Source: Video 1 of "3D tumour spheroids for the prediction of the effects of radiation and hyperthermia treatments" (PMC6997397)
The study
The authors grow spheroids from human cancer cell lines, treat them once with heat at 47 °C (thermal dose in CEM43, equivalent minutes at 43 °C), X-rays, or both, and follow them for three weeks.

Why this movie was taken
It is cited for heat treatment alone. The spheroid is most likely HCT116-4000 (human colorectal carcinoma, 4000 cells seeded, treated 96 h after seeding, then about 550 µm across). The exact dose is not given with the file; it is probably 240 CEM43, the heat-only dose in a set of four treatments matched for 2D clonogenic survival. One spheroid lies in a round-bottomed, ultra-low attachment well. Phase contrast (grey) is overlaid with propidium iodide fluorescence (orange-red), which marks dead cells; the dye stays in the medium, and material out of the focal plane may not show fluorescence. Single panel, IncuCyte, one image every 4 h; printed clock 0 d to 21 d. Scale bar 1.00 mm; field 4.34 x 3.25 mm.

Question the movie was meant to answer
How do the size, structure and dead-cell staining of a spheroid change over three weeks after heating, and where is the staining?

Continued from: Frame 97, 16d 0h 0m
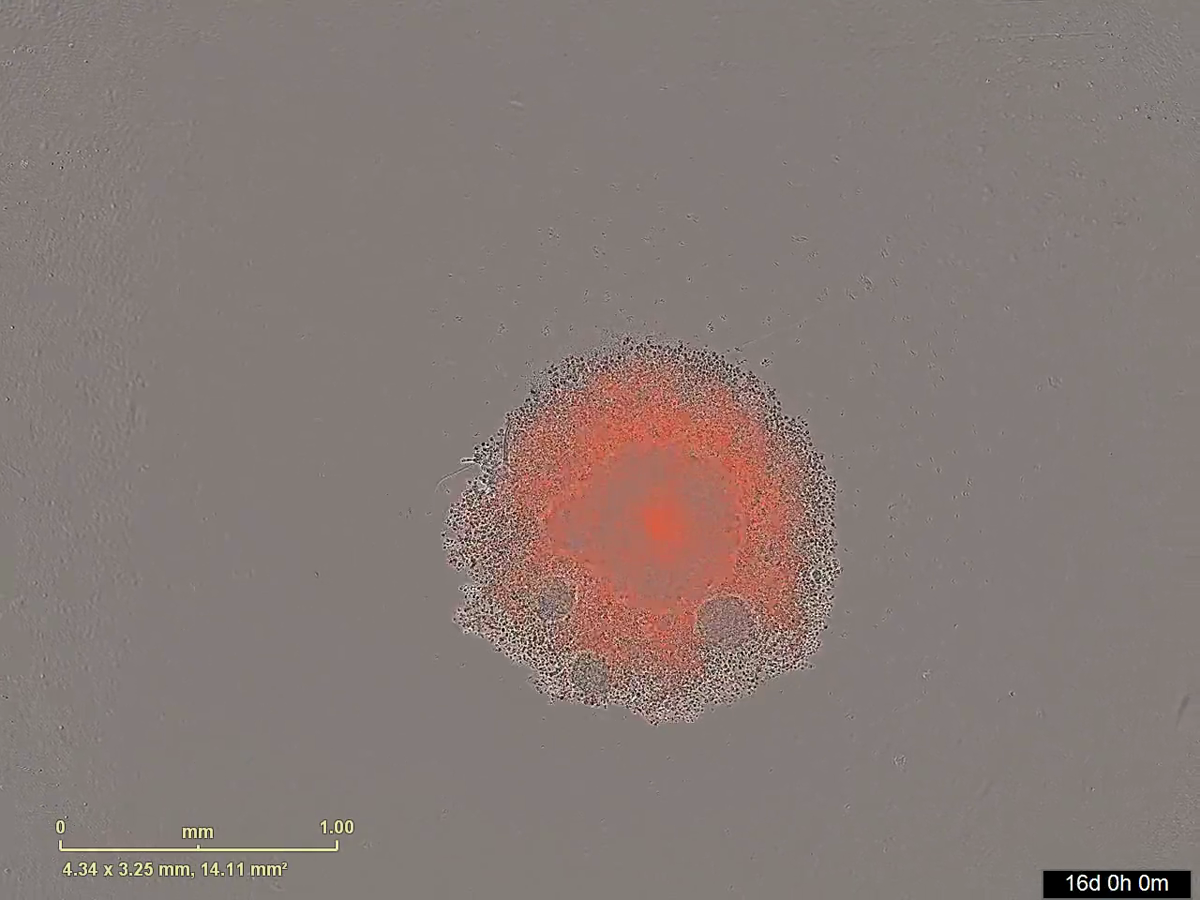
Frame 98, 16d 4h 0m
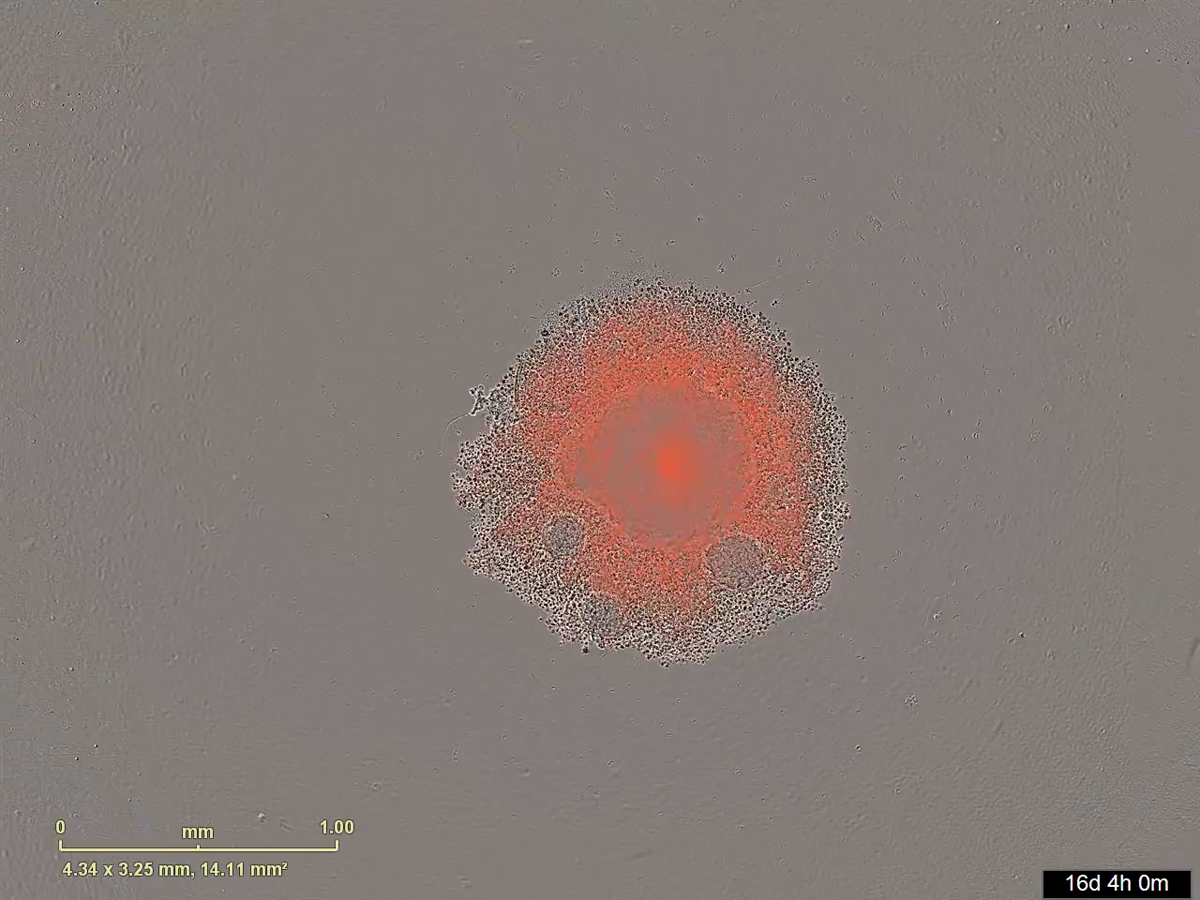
A group of cells beside the fibre changes shape strikingly over these 4 h, while the regrowing aggregates show no measurable growth or new fusion. A single bright, finger-like projection about 50 µm long gives way to a larger branched one, and the cells at its base draw into a tighter cluster. These are probably living cells extending and contracting, since inert debris would hardly do this while its neighbours hold still, although handling may have helped.

The whole body lies about 0.22 mm from its earlier place in the field, but the fibre at its edge and particles on the well floor shift equally, so the plate was repositioned and the cells did not migrate.

The largest nodule stays near 0.2 mm and still sits just outside the disc, and the disc keeps its blunt point, so the earlier fusion has survived another displacement. That favours real cell-cell adhesion over chance overlap. The separate nodules also hold their places to within one or two cell widths, so they are probably lodged in the surrounding dead material instead of rolling freely. The nodule nearest the margin looks less distinct, probably from focus or loose debris covering it, not from disintegration.

Propidium iodide keeps its bright centre within a paler disc and its stained surround, with no new wave of death.

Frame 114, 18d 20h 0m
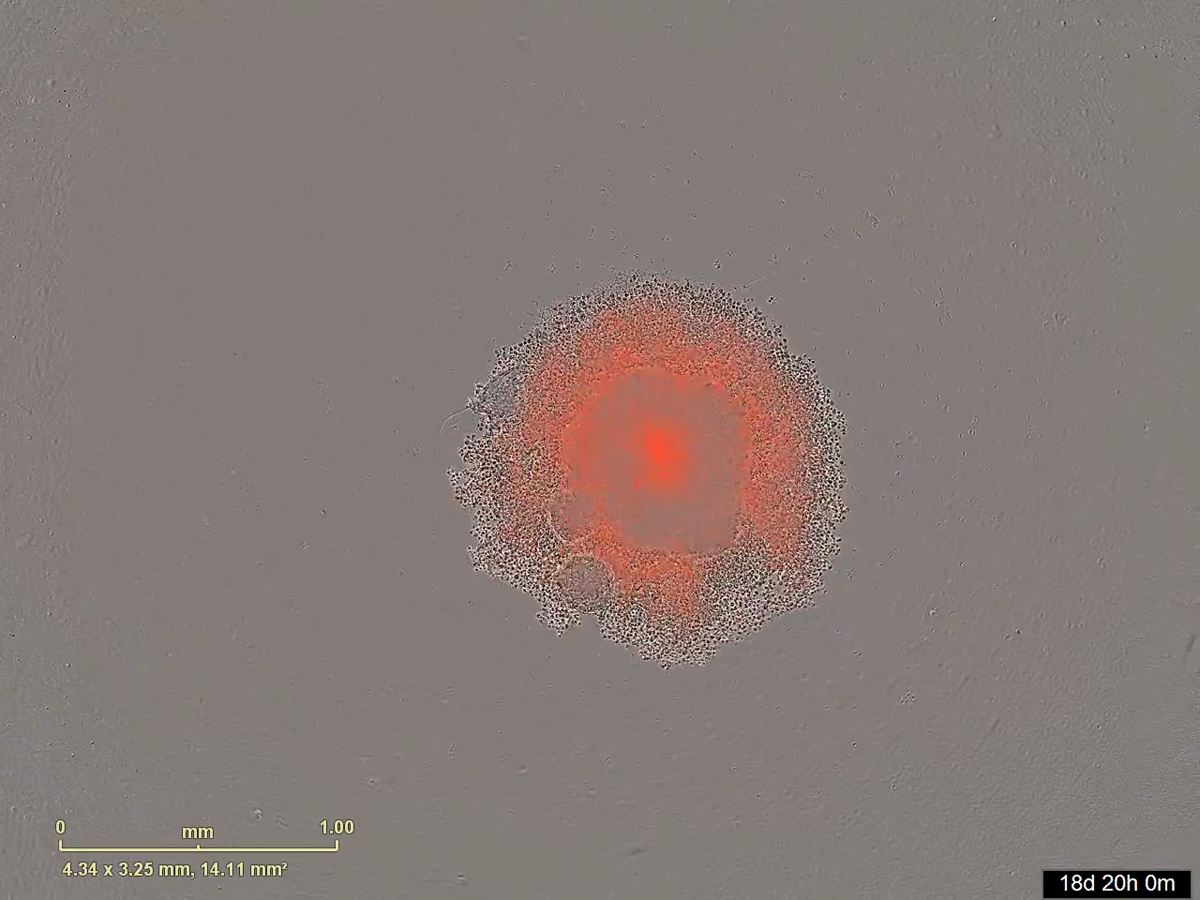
Surviving cells continue to rebuild one larger spheroid by drawing in and fusing regrown aggregates. The largest nodule reaches the disc by about day 17.5 and loses its separate boundary by day 18, leaving a broad corner that persists. Fusion, with some growth, widens the disc from about 0.6 to 0.65–0.7 mm across its shorter axis. The nodule on the fibre's side then moves inward and touches the disc in the last 12 h, but its outline remains, so overlap is still possible. The marginal nodule grows from about 0.15 to 0.19 mm and moves inward, opening a notch.

The cells beside the fibre keep extending and withdrawing projections, then draw in and round up into a nodule about 0.15 mm wide, which supports their being alive.

Propidium iodide at the disc's centre strengthens steadily, by about a quarter, and the bright spot broadens from about 0.15 to nearly 0.18 mm. This is consistent with a necrotic core forming as diffusion distances lengthen; in other HCT116 spheroids hypoxia precedes a necrotic centre that expands as the spheroid grows (PMC6218095). Overlying dead cells remain possible. The heap's unchanged width suggests that the dead material mostly stays put.

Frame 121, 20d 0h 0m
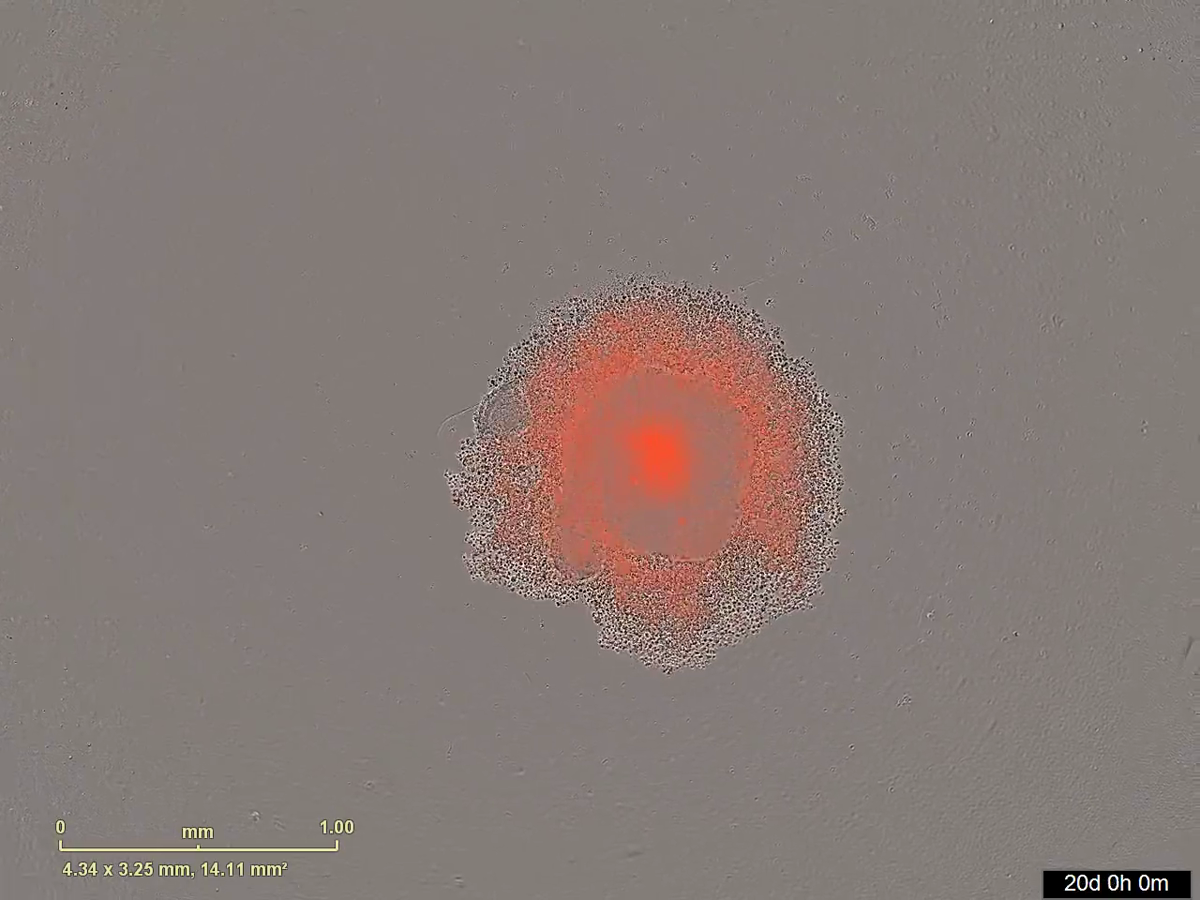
The regrowing spheroid keeps enlarging by taking in its satellite aggregates. The nodule that had just touched the disc loses its boundary by about 19d 8h and leaves a persistent shoulder, so fusion is now favoured over the overlap I left open. The next, marginal nodule moves about 0.1 mm inward, fastest between about 19d 8h and 19d 16h, and now abuts that shoulder with part of its outline still visible. A loose clump beside it disappears as the margin draws in, so some debris was probably dragged along. The propidium iodide haze over this nodule more likely comes from surrounding dead material than from sudden death inside it.

The disc's intense propidium iodide centre continues to broaden gradually, from roughly 0.18 to just over 0.2 mm. This strengthens the case for a necrotic core, probably starved of oxygen and nutrients as living tissue thickens, rather than renewed heat death. Meanwhile the nodule by the fibre rounds up and grows to nearly 0.2 mm, indicating that survivors still proliferate outside the main spheroid.

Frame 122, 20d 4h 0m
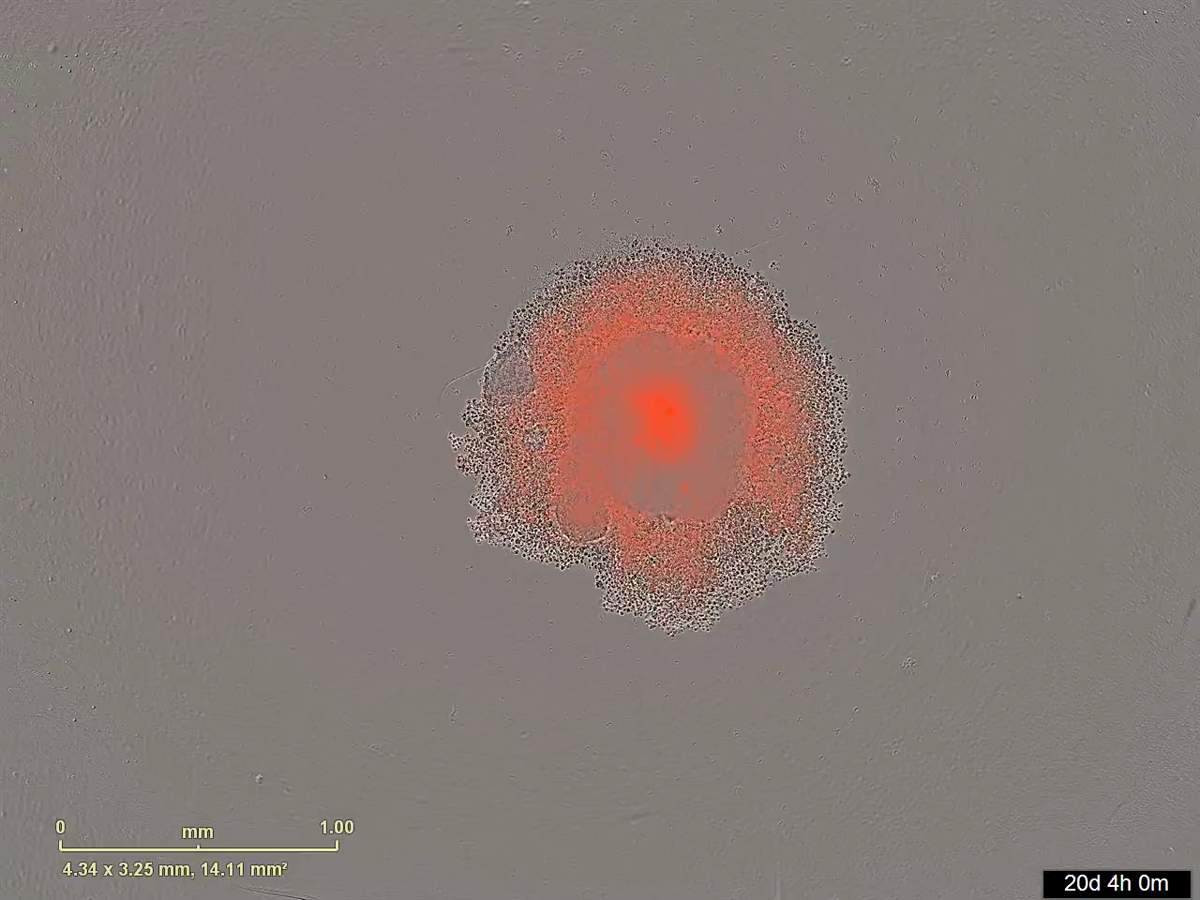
The regrowing spheroid shows no measurable growth or completed new fusion over these 4 h. The whole body lies about 0.14 mm from its earlier place in the field, but the fibre and nearby particles shift almost equally, so the plate was repositioned again and the cells did not migrate.

The marginal nodule still abuts the disc's shoulder with its outer contour visible, so it has not yet merged fully. Its keeping contact through the displacement fits adhesion, although surrounding debris could also hold it in place. The nodule by the fibre stays near 0.2 mm. A small weakly stained patch inward of the margin, below that nodule, looks slightly crisper, which could be a minor cluster of survivors packing together or just a focus difference.

Propidium iodide keeps its intense centre, about 0.2 mm wide, inside the paler disc; its slightly softer profile is too small a change to mean the probable necrotic core is expanding or clearing. The outer dead material shows no new wave of staining.

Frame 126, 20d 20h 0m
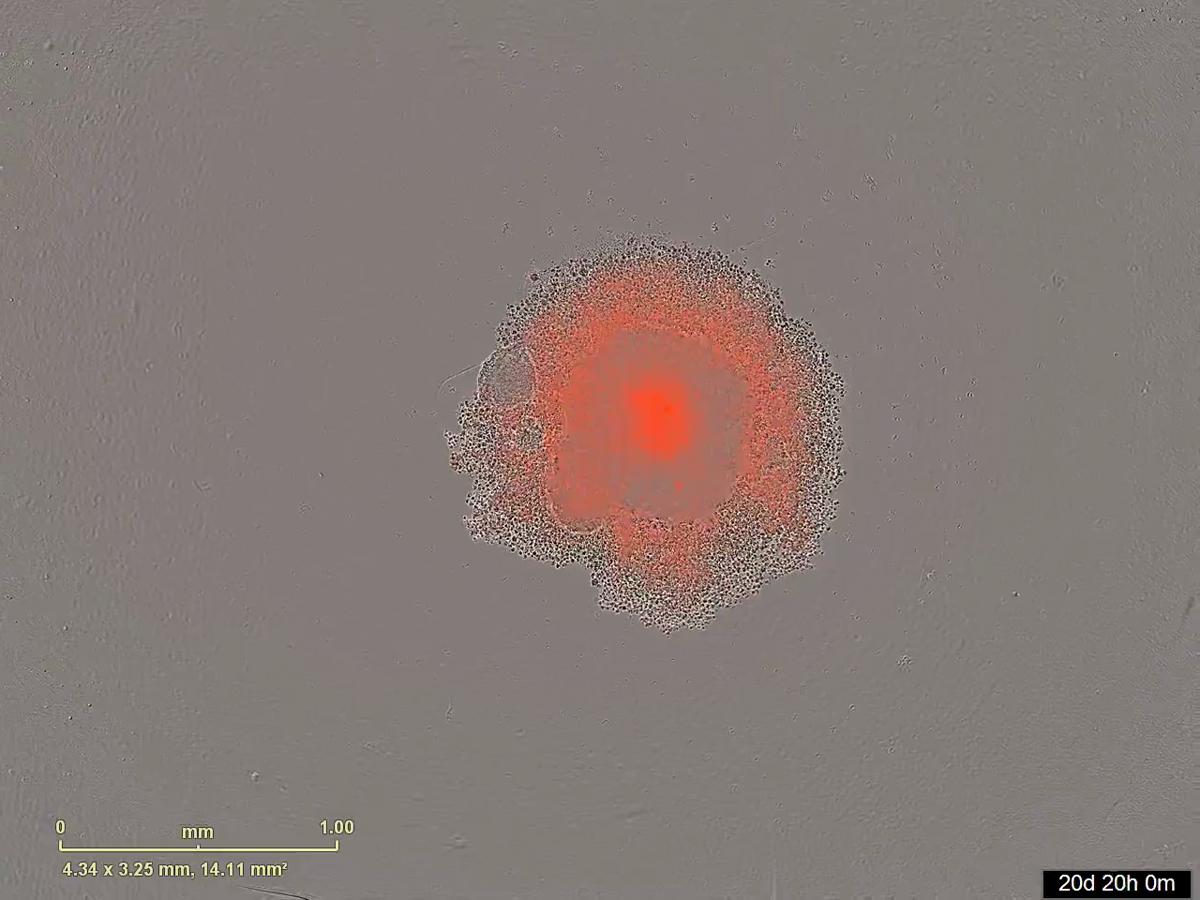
The regrowing spheroid is now absorbing the marginal nodule that had been resting against its shoulder. Over these 16 h the nodule moves roughly 30–40 µm inward while the heap's outer edge stays put. The contour between it and the disc fades by about 12–16 h on this day, leaving one outline with a broad rounded corner. Cadherin adhesion and tissue tension probably drive this, as in the earlier mergers, but so recent a join could still be partial overlap.

Propidium iodide over the nodule travels inward with it as a smooth haze, so dead cells are probably carried on it or lie within it; my earlier attribution to surrounding dead material alone was too simple.

The nodule by the fibre keeps a sharp outline and stays near 0.2 mm. The small patch inward of the margin remains a distinct rounded cluster, now nearly 0.1 mm across, making survivors more likely than a focus difference. The intense stained centre keeps broadening slowly, from about 0.22 to 0.24 mm, as expected if a necrotic core is still enlarging.

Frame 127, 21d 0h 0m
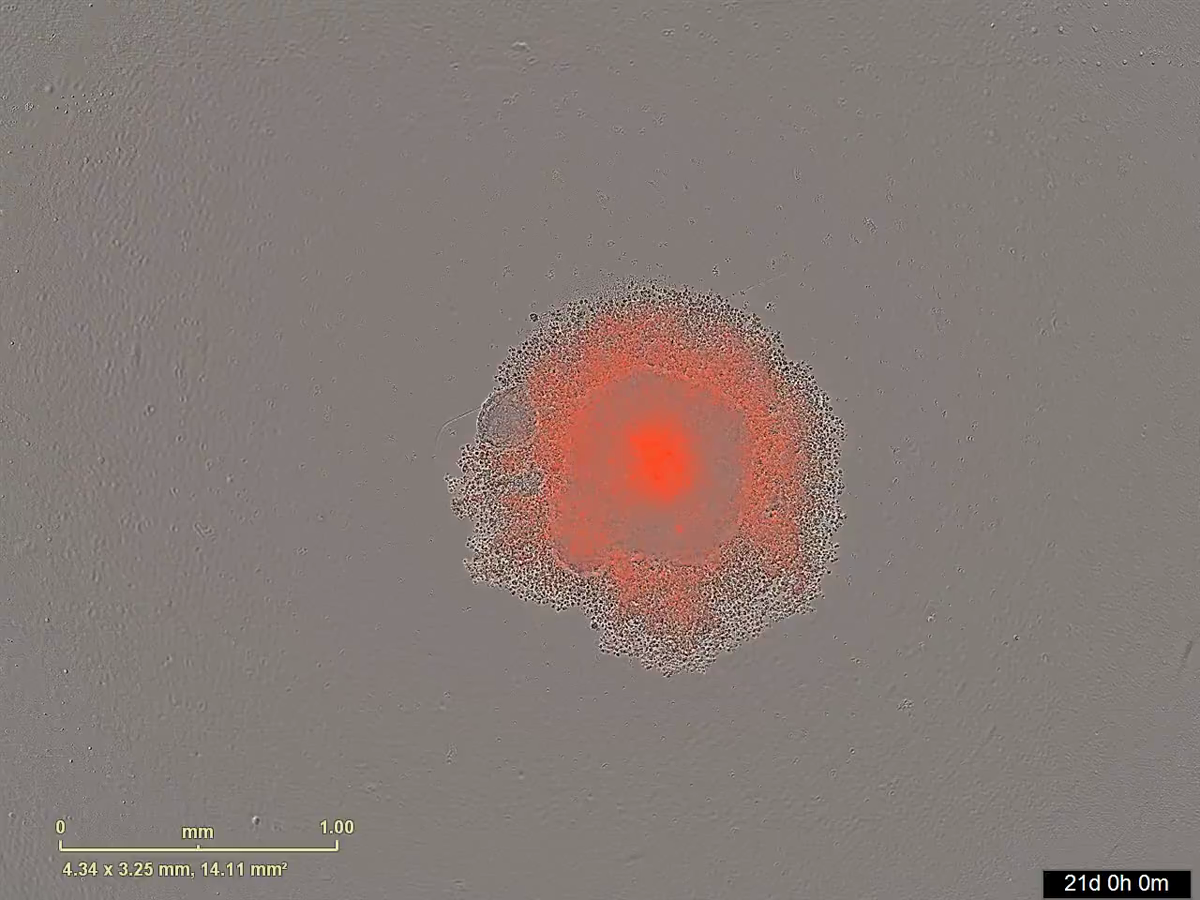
The regrowing spheroid shows no measurable growth or new fusion over these last 4 h. The whole body lies about 0.16 mm from its earlier place in the field, but the fibre and marks on the well floor shift equally, so this is another plate repositioning. The absorbed marginal nodule remains a rounded corner of the disc after the move, which modestly supports true fusion over overlap.

Outlines are slightly softer throughout, probably from focus. The nodule by the fibre stays near 0.2 mm and separate, but the small inner cluster has lost its crisp round edge, so my case for survivors there is weaker.

After three weeks, survivors have probably rebuilt a spheroid about 0.65–0.7 mm across, wider than the original 0.55 mm. Propidium iodide marks its centre, probably a necrotic core, and the surrounding heap of heat-killed cells, while the disc's weaker stain fits mostly living tissue. Heating therefore killed many cells but probably did not sterilise the spheroid.

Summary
Cells of a colorectal carcinoma spheroid adhere to one another, while heat damages their proteins, membranes and adhesions; propidium iodide reports those whose membranes fail. The spheroid starts about 0.5 mm wide, and by 4 h a collar of loosened cells surrounds a weakly stained body. Staining at the centre climbs steadily through the first two days without changing its profile; only from about 40 h does the stained zone spread outward, which favours delayed deaths in outer layers. The dying mass loosens into a heap about 0.8 mm wide at 2d 20h and 1.3–1.35 mm by day 8, then barely widens. Between days 5 and 7 the summed stain hardly changes while the centre pales, so the dead material mainly spreads and thins.

From about day 8 a weakly stained patch stands out near the margin, others follow, and a central disc about 0.5 mm wide gradually becomes paler than its surroundings. From about day 10 nodules round up, grow and merge with the disc at about days 12, 15, 18, 19 and 20.5. By day 21 the disc measures about 0.7 mm, with a stained centre and one large nodule still separate. Survivors have very probably rebuilt a spheroid inside the remains of the first.

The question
The movie answers this partly. Size and structure are clear: a compact body (0d) becomes a stained mass with a collar (2d 20h), a broad loose heap (8d), then a compact disc with nodules (16d 4h) that absorbs most of them (21d). Because the heap's width hardly changes after day 8, total area would miss the regrowth. Staining first covers the central body, spreads with the heap, then mainly occupies dead material around a paler disc, plus an intense centre that broadens steadily from about 0.15 mm at day 16 to 0.25 mm at day 21. Its depth remains unresolved, and viability was not measured. In the three companion movies, whose treatments are not given with the files, the stained central body instead shrinks and no such paler disc forms, so the regrowth is not something every treated spheroid does. One spheroid without an unheated control still cannot establish a typical response.

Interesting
Regrowth starts at several separate sites. A few surviving cells may each found a nodule, making the final spheroid a mosaic; separate foci are well supported, clonality is a guess. Multicolour barcoding before heating would test it.

Nodules move inward and merge while the heap's edge mostly stays put. Sinking down the curved well or pulling by living cells could cause this. Around day 16 cells beside the fibre extend and withdraw finger-like projections, so some survivors are probably motile, but this does not show that they pull the nodules. I am confident of the movement and fairly confident of fusion, but not of the force. Flat-bottomed wells, myosin inhibition and E-cadherin blockade could separate these causes, with confocal sections confirming fusion.

Cell-sized bodies at the heap's margin stay weakly stained for three weeks. They could be corpses that have lost nucleic acid, dormant survivors, or a layer too thin to detect. I favour corpses for most, with low confidence, because some nodules arose near the margin. Picking margin cells for ATP, EdU and colony assays, with a fresh nuclear stain, would distinguish these.

